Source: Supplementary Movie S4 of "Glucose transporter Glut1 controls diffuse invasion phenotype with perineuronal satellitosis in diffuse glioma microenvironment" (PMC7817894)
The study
The authors made a mouse glioma cell line, IG27, by stably transfecting SV40-immortalized mouse glial cells (OS3) with a plasmid encoding the histone mutant H3.3K27M. They use it, with empty-vector OS3 cells as the control elsewhere, to study how glioma cells relate to neurons and vessels in the brain.

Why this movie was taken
It is part of the in vitro coculture experiments. Primary neurons from newborn wild-type mouse brains were cultured until they formed aggregates, then IG27 cells were added and filmed with an automated live-imaging system (Keyence BZ-X800). Only IG27 cells and neurons are in this movie; there is no control panel. It is a single greyscale transmitted-light view that looks like phase contrast, with no fluorescent marker, black side bars and a printed caption at the bottom. The paper says cultures were monitored for up to 5 days and cell tracking used 48 h, but the duration and frame interval of this movie are not stated. No clock or scale bar is visible in the frames supplied.

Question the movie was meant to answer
How do IG27 cells behave over time when cultured together with neurons?

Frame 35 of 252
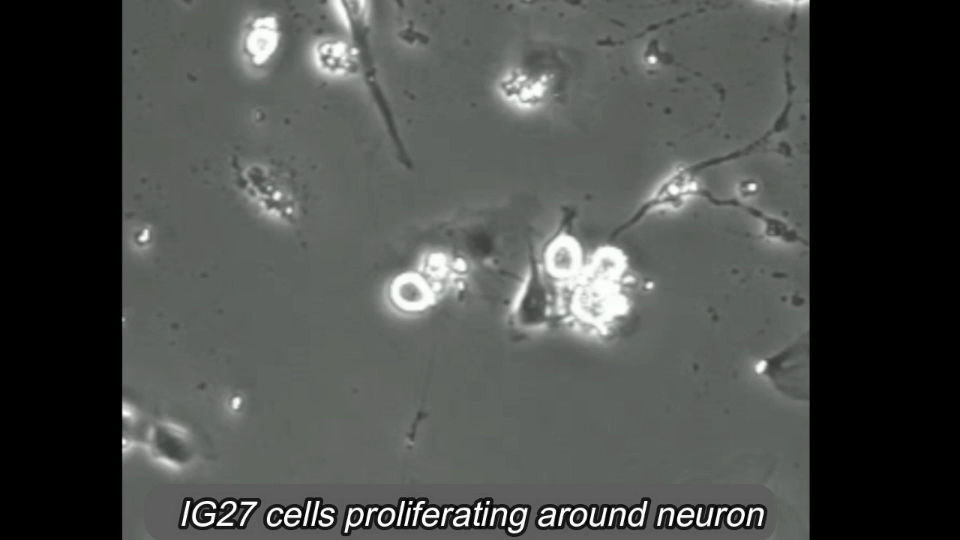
This coculture puts proliferating glioma-like cells beside postmitotic neurons. IG27 cells carry SV40 immortalization, which typically disables p53 and Rb, plus H3.3K27M, which in other gliomas inhibits PRC2, lowers H3K27 trimethylation and holds cells in a progenitor-like state. Neurons survive in culture by adhering to one another and extending neurites. In other glioma models, they also promote tumour growth through secreted neuroligin-3, BDNF and synaptic input. The movie asks whether IG27 cells approach, contact and multiply around neurons; without a control, it cannot show that neurons cause any growth.

At this point the cells are sparse, with much open substrate. The clustered, refractile bodies near the centre are probably a neuronal aggregate, and a small soma beside it sends out long, thin, beaded processes, as neurons do. A dark, tapered cell and a round cell with a short stalk already touch the cluster; they are plausibly IG27 cells, but no marker confirms this. A very thin, spread cell appears to lie between the cluster and another smooth round cell. That round cell could be entering mitosis or merely weakly attached, and a single frame cannot decide. Granular, fragmented bodies elsewhere suggest that some cells have died, common in primary neuronal cultures.

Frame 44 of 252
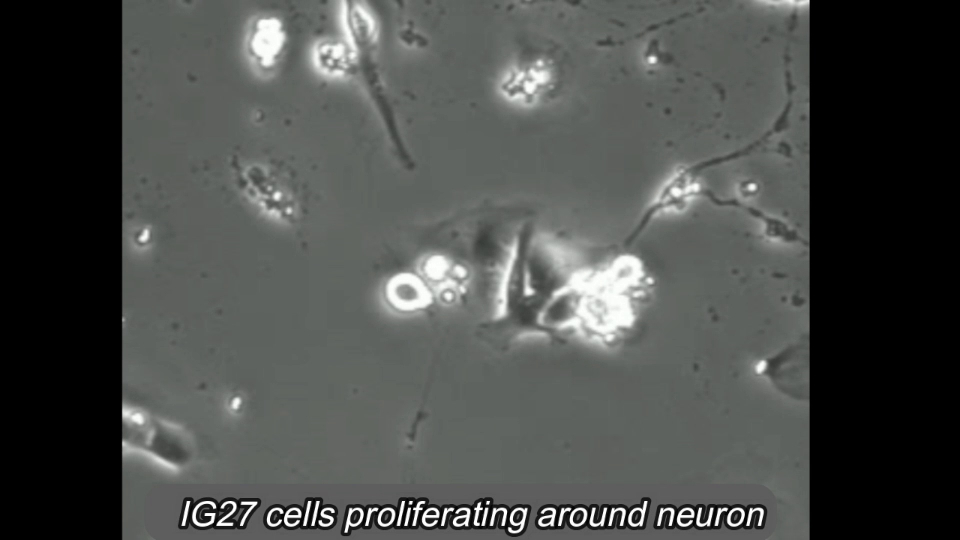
The cells beside the aggregate, probably IG27, are spreading and pressing against it while the neuron stays put. The round, stalked cell is no longer recognisable. In its place, a broad, thin sheet reaches toward the dark tapered cell, and a flatter, dark-bodied cell hugs the aggregate's edge. The tapered cell has also lengthened and put out a flat skirt. Integrin adhesion and actin-driven lamellae would probably produce this flattening. The stalked cell may simply have re-spread, or it may have divided into the two flat profiles; no furrow or daughter pair is visible, so I would not count a division. All of this falls between two successive images, and the second is then held, so neither a rate nor a pause can be read.

The aggregate shifts slightly away from the spreading cells, perhaps pushed, while the nearby neuronal soma and its beaded processes barely change. The other round cell stays rounded, which still does not separate mitosis from weak attachment.

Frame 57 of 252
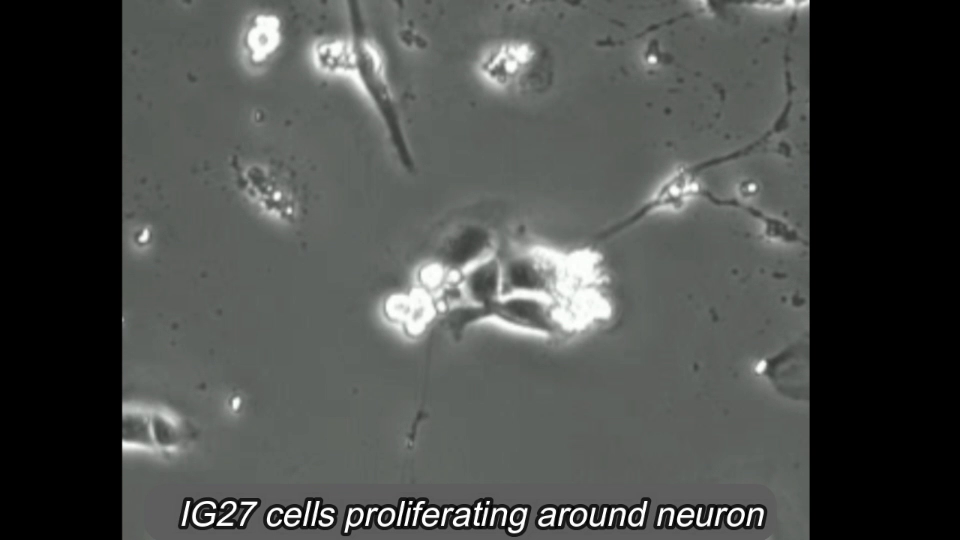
The presumed IG27 cells are packing into a tight group against the aggregate and seem to haul it about. The aggregate first moves outward by nearly half its own width, then back by most of a width, past its starting point and towards them, as they shorten and round up. A neurite from the nearby soma reports the change in load: it bends as the aggregate approaches, then straightens and lengthens, while its soma stays anchored. Actomyosin pulling through cell-cell adhesions is the likely cause, so my earlier "pushed" covers only the outward phase.

About four dark bodies are distinguishable in the group before and after, so it has compacted without clear growth. The smooth round cell first elongates, then becomes a three-lobed, refractile cluster in which two lobes have their own grey centre. That fits late cytokinesis with a bleb, but blebbing without division would look similar; flattening daughters would decide. At the lower left, two adjoining dark profiles stay separated by the bright boundary they have had from the start, so it does not record a new division.

The elongated cell at the top slides its soma towards its fixed tip, resembling nuclear translocation during migration.

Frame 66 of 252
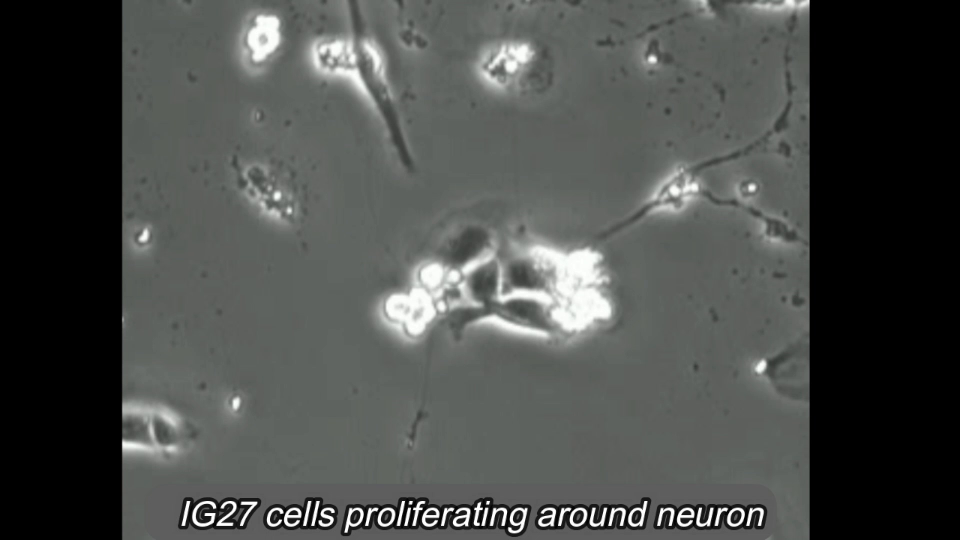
The coculture shows no biological change over this interval. The presumed IG27 cells, the aggregate, the anchored neuron and its neurite all keep the same outline and position. Even fine edges, such as the thin lamella fringing the uppermost cell of the group, stay put. Living lamellae normally ruffle, so this is most likely the same image held on screen, as happened earlier, and it does not show that the cells paused or that the pull on the aggregate reached balance.

The lobed, refractile cluster is therefore still undecided between division and blebbing death, because no daughters have flattened out of it. The held view does suggest that my count of about four was slightly low: a fifth dark, flattened profile probably lies at the group's lower edge, beside the refractile lobes. It may be a separate cell or an extension of a neighbour, so it is not evidence of proliferation.

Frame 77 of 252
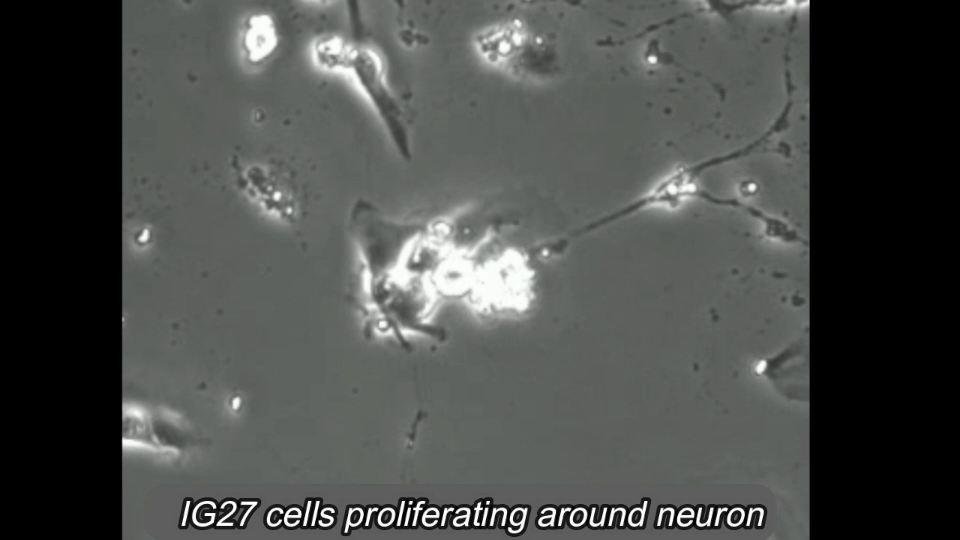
The presumed IG27 cells have drawn the aggregate right in among themselves, and the group is now remodelling as one mass. The aggregate jumps towards them by about its own width in one step and then nearly holds its place. The neurite that reached it follows, lengthening to a swollen tip just short of the aggregate, while its soma stays anchored. It was probably towed while attached. A small refractile bead now sits in the gap, and bead and tip swing again in the second step, so the remaining link may simply be too thin to see.

On the far side, where the lobed refractile cluster lay, a flat cell appears and then spreads into a broad lamella. This favours live cells re-spreading, perhaps daughters, over death of the whole cluster, although small blebs remain. Later a smooth, round cell with a darker, bar-like centre stands out beside the aggregate. This is a good candidate for mitotic rounding, but no chromosomes or furrow can be resolved. Overlap and halos prevent a count, so proliferation remains unproven.

Near the top, the granular cell flattens, extending a darker sheet.

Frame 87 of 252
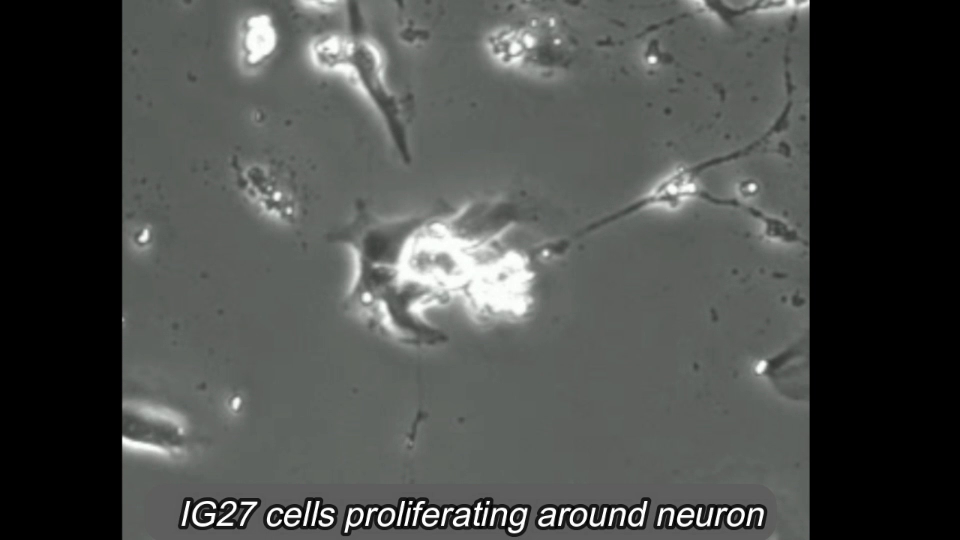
The presumed IG27 cells keep remodelling around the aggregate, now with more polarised shapes, while the aggregate itself barely moves. One cell on the outer side has sharpened into two pointed tips joined by an inward-curving edge, as happens when actomyosin tension pulls a cell border between fixed adhesions. On the opposite side, the faint lamella has become a darker, narrower extension, probably a partly retracted or thickening cell body. The change arrives in one step after a held image, so its speed is unknown.

The smooth round cell, my mitotic candidate, is gone. In its place lies a wider refractile body with two dark patches side by side, which could be two young daughters, a re-spreading cell or overlapping neighbours; no furrow separates them, so division remains plausible but unproven.

The neurite tip and its bead stay put. Because the aggregate is also still, this does not tell whether they remain joined. At the lower left, the bright boundary between two adjoining profiles has vanished and only one elongated profile remains in view; its neighbour has probably slid beneath it or out of the field.

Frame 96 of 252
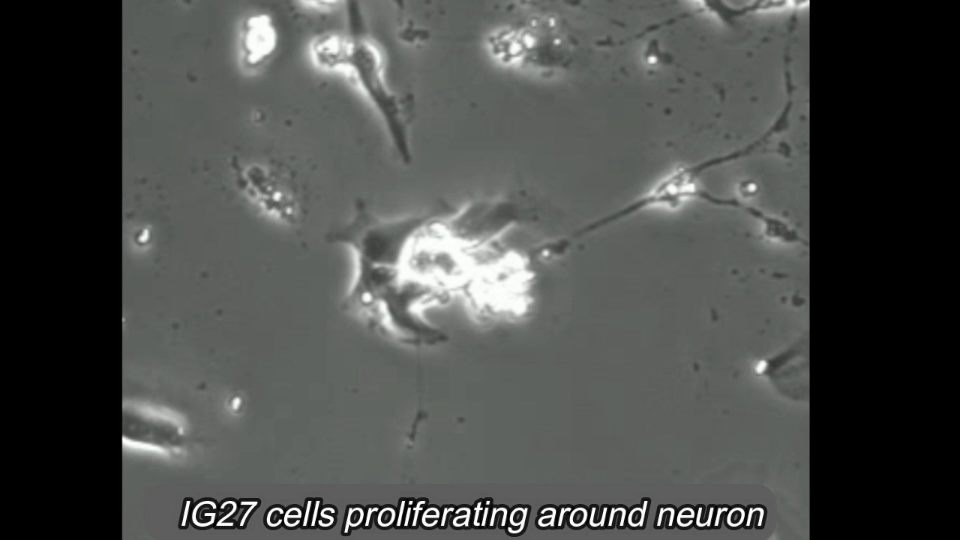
The coculture shows no biological change here. The presumed IG27 cells, the aggregate, the neuron and its neurite tip all keep their outlines, down to the pointed protrusions and inward-curving edge of the outer cell. Since living edges normally ruffle, this is most likely another held image, so it does not show that the cells have settled or that tension within the group has balanced. The wide refractile body beside the aggregate also stays unresolved: its dark patches could be daughters, a re-spreading cell or overlapping neighbours.

The held view does show a hair-thin thread running from the group's lower edge to a small dark body on open substrate. It could be a retraction fibre left by a cell that withdrew, or a neurite from the aggregate; if the group moves, a thread that tightens or bends would show that it is mechanically attached, though not which it is.

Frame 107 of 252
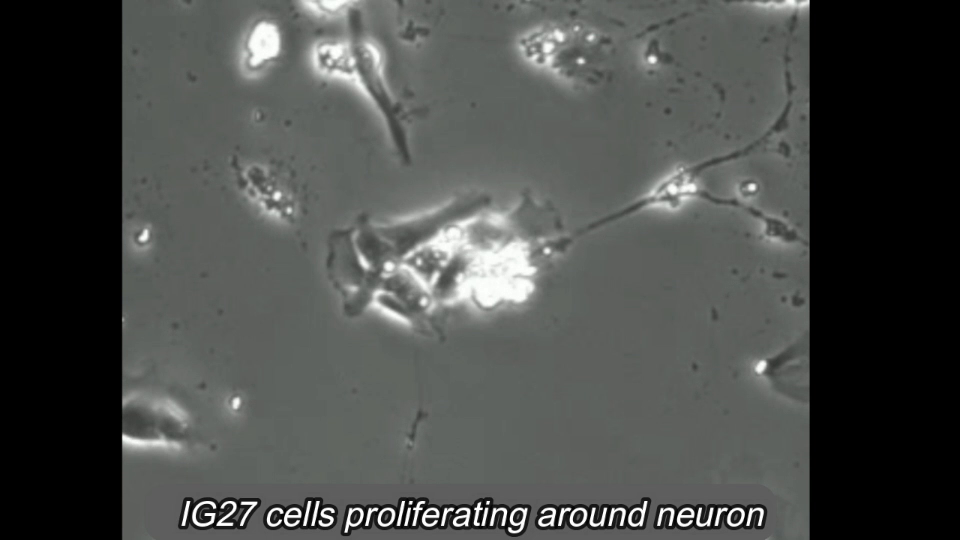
The presumed IG27 cells are flattening out of the refractile mass beside the aggregate and spreading along its flank. In a first step, the wide refractile body gives way to flat, dark profiles. In a second, bright boundaries separate several adjoining granular profiles there. This fits daughters re-adhering after mitosis better than dying cells, but cells that had been piled up could spread the same way, and no furrow is seen. I can distinguish at least six profiles, against about five before. That is compatible with proliferation, though flattening also makes hidden cells countable.

At the outer side, the inward-curving edge fills with a thin lamella, so protrusion, probably actin-driven, has replaced the earlier taut border. Another thin sheet spreads past the aggregate towards the neurite tip. The aggregate rocks one way by about a fifth of its width and then partly back, and the neurite's tip and bead rock the same way by less, a hint that a link survives. The hair-thin thread stays nearly straight, giving no clear sign of load. The granular cell near the top moves away from the group, so attraction to the aggregate is not universal.

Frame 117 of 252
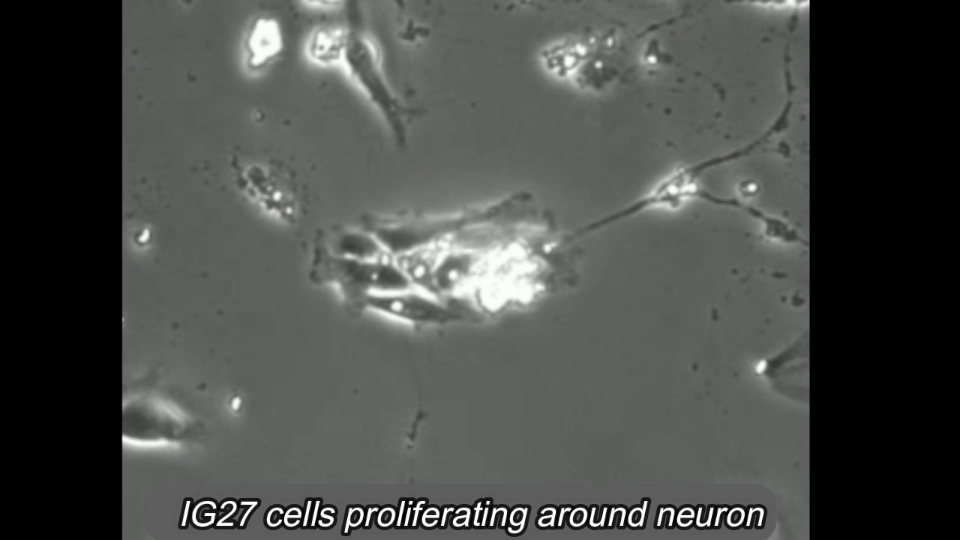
The presumed IG27 cells are flattening into a cohesive patch that now extends past both ends of the aggregate. After a held image, one step shows the cells beside the aggregate as elongated, roughly parallel profiles pressed along bright boundaries. Close packing with cell-cell adhesion and shared tension would probably align them this way. I still distinguish about six bodies, so this step shows spreading and reordering, not a clear gain in number. The well-spread, intact profiles do strengthen the case that most of the earlier refractile mass was living.

The long cell along the upper flank thins into a sheet, and another thin, ragged lamella extends beyond the aggregate to the neurite tip. The tip looks less distinct, perhaps because it is overlapped, but the neurite and soma hardly move. Contact is therefore plausible; a synapse cannot be inferred.

The tapered cell near the top draws its tip back from the group, and the granular cell there moves farther away, so not all cells join the patch.

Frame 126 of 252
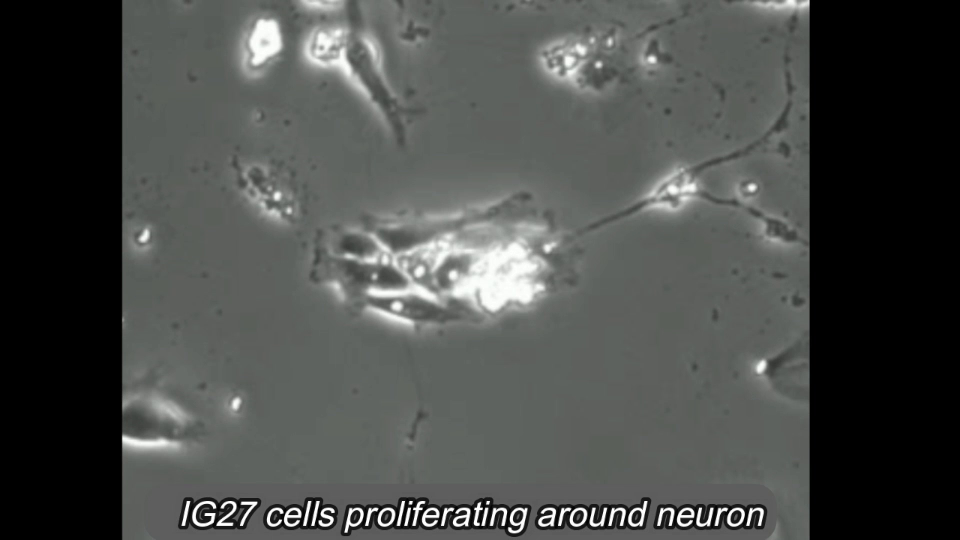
The coculture shows no biological change over this interval. The parallel, presumed IG27 cells, the ragged lamella beyond the aggregate, the neuron and its neurite all keep their outlines, as do the tapered and granular cells outside the patch. Even the thin lamellar edges stay fixed, so this is most likely another held image. It does not show that spreading has finished or that the patch has reached mechanical balance.

The count therefore stays at about six bodies, with the aggregate's glare possibly hiding others, and proliferation is still not directly shown. The neurite still ends near a small refractile bead at the aggregate's margin, where the lamella also lies. The bead could be a neurite swelling, a cell bleb or debris, so contact remains plausible but unproven; if the patch moves and the neurite bends or stretches with it, that would support a physical attachment.

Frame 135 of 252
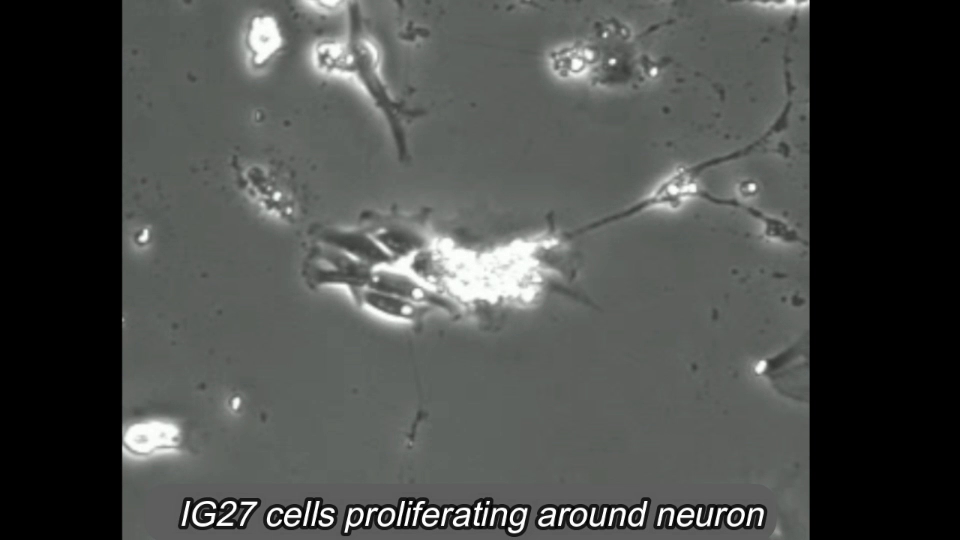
The presumed IG27 cells reorganise around a refractile mass that has widened, while their flat flank sheet withdraws. In one step, followed by a held image, the bright mass spreads over the place where granular profiles lay and reaches the neurite tip. Some of these cells have probably rounded up or been drawn onto the aggregate, though the aggregate itself may have loosened or spread. Clustered mitotic rounding is possible, but no furrows are visible. The neighbouring parallel cells tighten into narrower spindles; I still distinguish about six, so there is no clear gain.

The upper sheet retracts to a ragged fringe with short spikes, while a new tapered protrusion extends past the aggregate's far end. The neurite stays straight despite this, giving no sign of load.

At the lower left, the flat cell has become a bright, two-lobed body, a candidate for division, although detachment or death could look similar. The tapered cell near the top re-extends toward the group, so its earlier withdrawal was temporary.

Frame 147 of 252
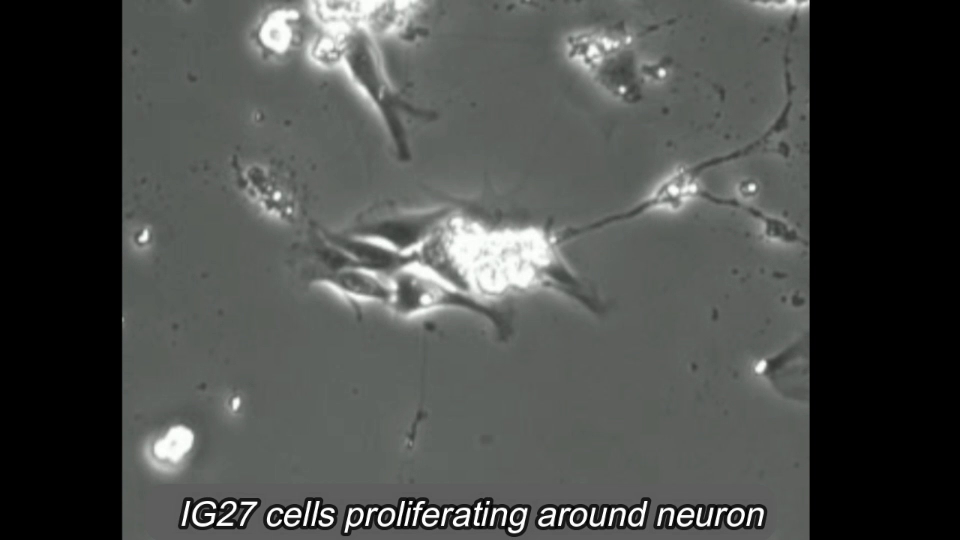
The presumed IG27 cells become more polarised and splay outward from the aggregate while staying attached to it. In one step, the cells beside it sharpen into spindles and one sends a broad-footed process under the aggregate; after a held image, a second step stretches the upper cell along its flank and thickens the wedge at the far end. Adhesion at the tips plus actomyosin tension probably gives these shapes. The upper lamella gives way to fine spikes, likely filopodia or retraction fibres.

The refractile mass compacts into clustered round bodies, without visible furrows. I count six or seven profiles; the extra one may be the far-end wedge, so growth remains unproven.

The thread's upper end swings while its lower body stays fixed, supporting mechanical attachment. The neurite stays straight.

Near the top, a second refractile clump moves into view behind the tapered cell, whose tip holds still; that cell may be pulling it. The lower-left body rounds further without flattening daughters, leaving division unsupported.

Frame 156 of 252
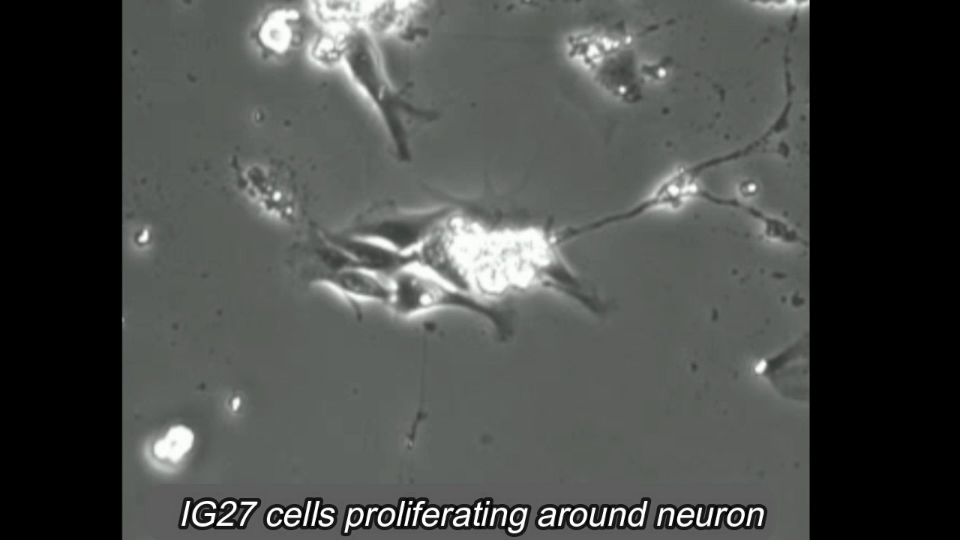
The coculture shows no biological change over this interval. The splayed, presumed IG27 cells, the aggregate, the neuron and the cells outside the group all keep their outlines, and even the fine spikes above the group and the broad foot beneath it stay fixed. Such structures usually remodel quickly in living cells, so this is most likely another held image. It does not show that the cells have settled, and the count stays at six or seven, with proliferation still unproven.

The held view does show where contact is most plausible. The neurite reaches a small refractile bead at the aggregate's margin, and a straight, pale edge runs from that bead down to the wedge-shaped cell at the far end. This could be a taut cell border anchored at the neurite tip, or only the wedge's phase halo crossing it. If the wedge moves and the bead or neurite follows, that would support a physical attachment, though not a synapse.

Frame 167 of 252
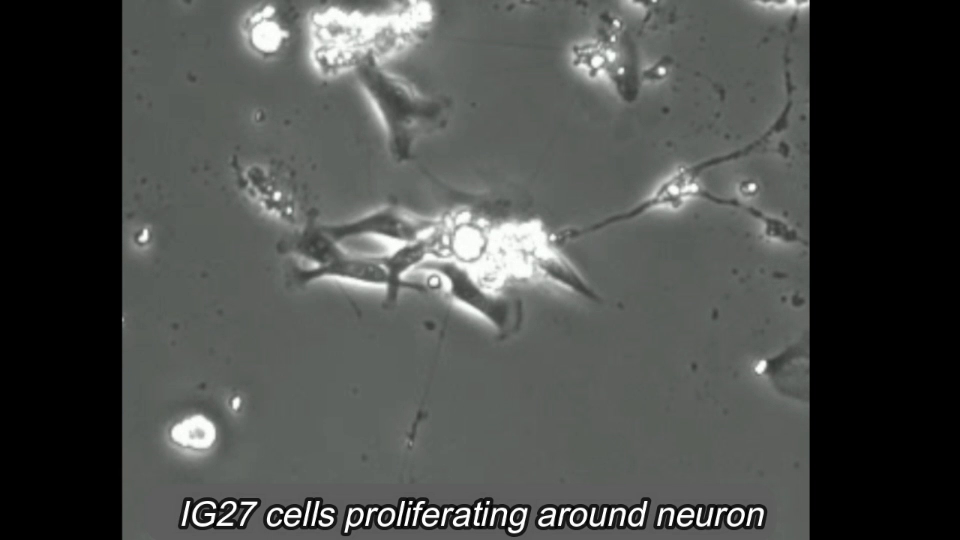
The presumed IG27 cells are loosening from a packed sheet into a network of spindles, while one cell at the aggregate's edge has probably rounded up. In the first step, a smooth, highly refractile sphere appears there; after a held image, it is still spherical but ringed by small blebs. Mitotic rounding fits, since dividing cells can bleb, but so do apoptosis or a detaching cell; no chromosomes, furrow or daughters are visible. Including it, I count about seven profiles, so proliferation remains unproven.

In the second step, gaps widen between the flank cells, which stay joined by narrow processes, suggesting contraction against persistent contacts. The process under the aggregate thickens into a cell body, perhaps by soma translocation. The thread's upper end swings towards it, away from a dark speck lying beside that end, while its lower body stays fixed; the thread is therefore held by the moving cells above and anchored below.

The far-end wedge narrows to a point without visibly pulling the neurite, weakening the proposed link. The tapered cell near the top broadens as its refractile clump advances. The lower-left body rounds, then becomes slightly lobed with two small darker centres, but no furrow or separate daughters can be made out.

